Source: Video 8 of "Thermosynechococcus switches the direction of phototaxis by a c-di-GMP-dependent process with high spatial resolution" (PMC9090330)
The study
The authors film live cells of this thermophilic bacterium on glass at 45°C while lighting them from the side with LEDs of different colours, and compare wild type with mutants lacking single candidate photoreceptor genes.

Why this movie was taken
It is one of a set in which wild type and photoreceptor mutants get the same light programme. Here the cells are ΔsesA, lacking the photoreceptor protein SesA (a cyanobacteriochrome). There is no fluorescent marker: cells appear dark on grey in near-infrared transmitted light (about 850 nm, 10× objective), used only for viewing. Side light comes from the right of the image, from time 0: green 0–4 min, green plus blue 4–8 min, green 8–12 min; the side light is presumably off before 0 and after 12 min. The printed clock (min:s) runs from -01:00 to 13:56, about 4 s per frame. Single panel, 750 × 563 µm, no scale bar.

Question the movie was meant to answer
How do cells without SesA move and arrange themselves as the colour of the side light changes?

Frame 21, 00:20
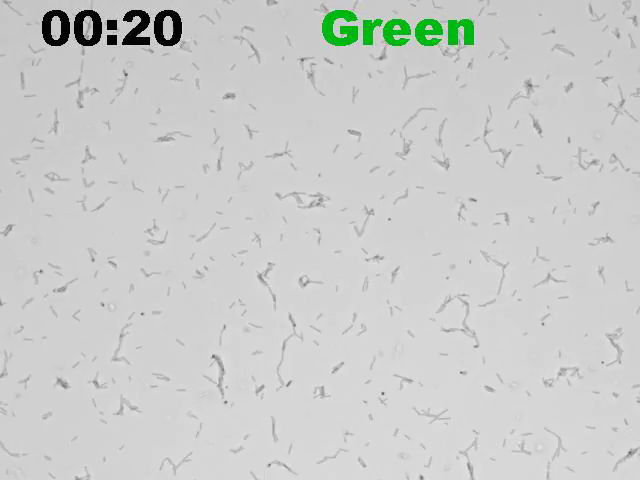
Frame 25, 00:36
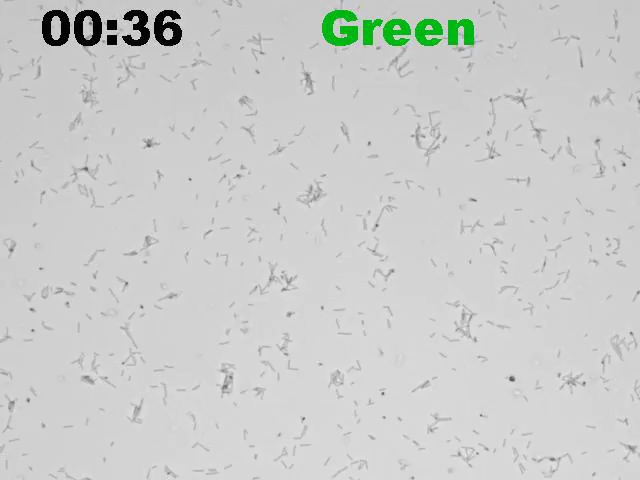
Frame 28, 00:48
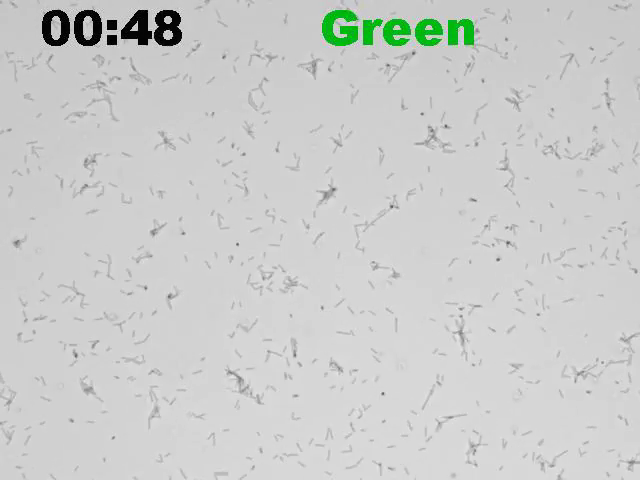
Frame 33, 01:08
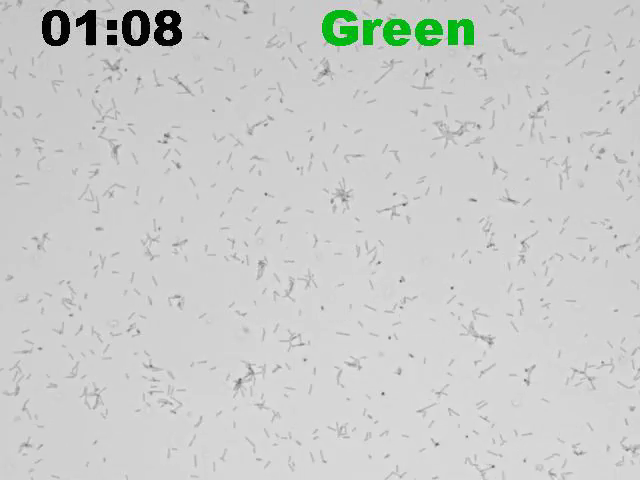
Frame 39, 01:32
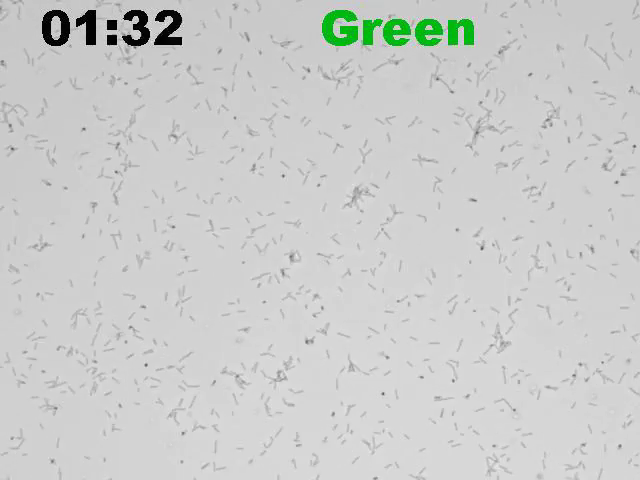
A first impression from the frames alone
Lights-on triggers a fast, self-cancelling burst of chain formation that does not need SesA. Within 8–20 s of green switching on, mostly single rods link into branched chains and clumps. Larger groups go from about 15% to nearly half of the cell area, and separate objects fall from about 670 to 360. The chains then kink, break or draw into star-shaped knots while green stays on. Green is not expected to promote aggregation, and SesA, the blue-activated cyclic di-GMP source, is absent. The response therefore looks like an adapting reaction to the light step rather than to the colour. The notes record a similar response in wild type and at a repeated lights-on. A guess is that pili extend or grip neighbours more for a moment when photosynthesis or proton motive force jumps.

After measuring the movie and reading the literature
Lights-on makes gliding cyanobacteria briefly link into chains
When side light comes on after darkness, these single-celled bacteria link into chains and clumps within about 20-40 seconds in all five movies of strains that can make pili and not in the one movie of a pilus-motor mutant; under green the links loosen again, fully in the strain studied here but only partly in normal cells.

What has not been tested comes first: no movie shows pili at lights-on, no photosynthesis inhibitor was used, and each strain has one or a few movies. The cause is therefore open.

What is seen is clear. In darkness these rods wander singly and some stand on one pole. When green comes on, ΔsesA cells lie down within 8-12 s (upright dots about 50 to 10) and by 20 s are joined in branched chains. Separate objects fall from 642 to 338, and groups above 60 px hold 62% of cell area instead of about 27%. The chains kink, knot and come apart, and the count is back to 623 by 100 s with green still on. Drift toward the lamp appears only after about 40 s. Stuck particles do not move or change contrast, and random rods give only 6-8% in such groups.

The rapid linking occurs at 6 of 6 dark-to-light steps in 5 of 5 pilus-competent movies, and those are the largest falls found anywhere in each movie. The blue case is modest. The single ΔpilB movie shows nothing, at twice the density. Since ΔpilB cells also do not move, movement and pilus links remain unseparated.

The self-cancelling half is narrower than first claimed. ΔsesA recovers fully and ΔsesC late, from a start that was already clumping. WT regains only about half of its fall, the on-off steps about 66% and 30%, and blue none. Slowing of lone cells during the burst is seen in ΔsesA but not WT.

The first reader's interpretation is partly right. SesA is not needed, but ΔsesA is not low in c-di-GMP: under green it has about twice WT (Fig 3C). It is not a reaction to any light step: adding blue to green gives a slower, lasting rise. I infer that light onset triggers gripping through the pilus machinery and that green allows release. A c-di-GMP pulse is the main rival.

The paper reports microcolonies under blue, red and green+blue, aggregation from about 1 min, and a 30 s delay before directed movement. Its group-area plot, Fig 6B, covers green+blue only; its stills are at 4 min; its pilus speeds are from steady light. None shows the first 40 s of green. Seven searches and two other papers read in passages found no such pulse. The deciding test is fast imaging of labelled pili at lights-on, with DCMU or an uncoupler, and ΔpilT1 beside ΔpilB.

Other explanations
1. Focus, vibration or display artefact: <0.03. Stuck particles unchanged; repeats in 5 of 5; absent in ΔpilB.

2. Chance encounters from faster movement at lights-on: 0.15. Lone-cell displacement falls in ΔsesA but is unchanged or slightly raised in WT, so this is not excluded for WT. Groups far exceed random overlap and directed drift comes later.

3. c-di-GMP pulse (made by SesC or another enzyme, then removed by green-activated SesC/SesB): 0.2. For: ΔsesC keeps chains longer, ΔsesA has raised c-di-GMP in green and the largest burst, blue does not reverse. Against: onset within 8-12 s; ΔsesC is one sparse, pre-clumped movie.

4. Only lying down is light-driven and chains follow because flat rods touch more: 0.15. Random flat rods do not reach the measured grouping.

5. 'Adapting reaction to any light step, not colour' (first reader): 0.1 as stated. Adding blue at 4:00 in ΔsesA gives a slower rise (655 to 532 objects over about 75 s) that lasts until blue is removed, and WT blue from dark keeps clumping. A fast onset may be shared across the 2 colours seen; reversal is not.

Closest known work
Nearest: PMC9090330 (the source, opened). Same: light-induced linking of T. vulcanus cells within about a minute (blue, red, green+blue) and loosening over minutes. New here: linking within about 20-40 s of green alone, before phototaxis, preceded by lying down, present without SesA or SesC, and loosening under constant green.

PMC12288463 (review, opened by passages): PilB, presumably via pili, is important for T. vulcanus microcolonies; no light-onset pulse in the passages read.

PMC5340875 (opened by passages): Synechocystis speed and bias after light switches, with photosynthetic energy as a possible factor; movement, not linking.

Abstract openings only: PMC5871770 (c-di-GMP and aggregation in T. vulcanus), PMC3691265 (gonococcal pilus speed and proton motive force), PMC5736714 and PMC7237038 (models with pilus links).

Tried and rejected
Focus or jolt (rejected). Threshold dependence and random overlap (rejected). Bursts at random times (largest falls sit at lights-on in all 5 pilus-competent movies). 'Any light step' (not supported). 'SesA absent means low c-di-GMP' (contradicted). General slowing of cells during the burst (seen in ΔsesA, not in WT; dropped). Complete self-cancelling as a general rule (dropped). Duplicate frames in video 5 were ignored.

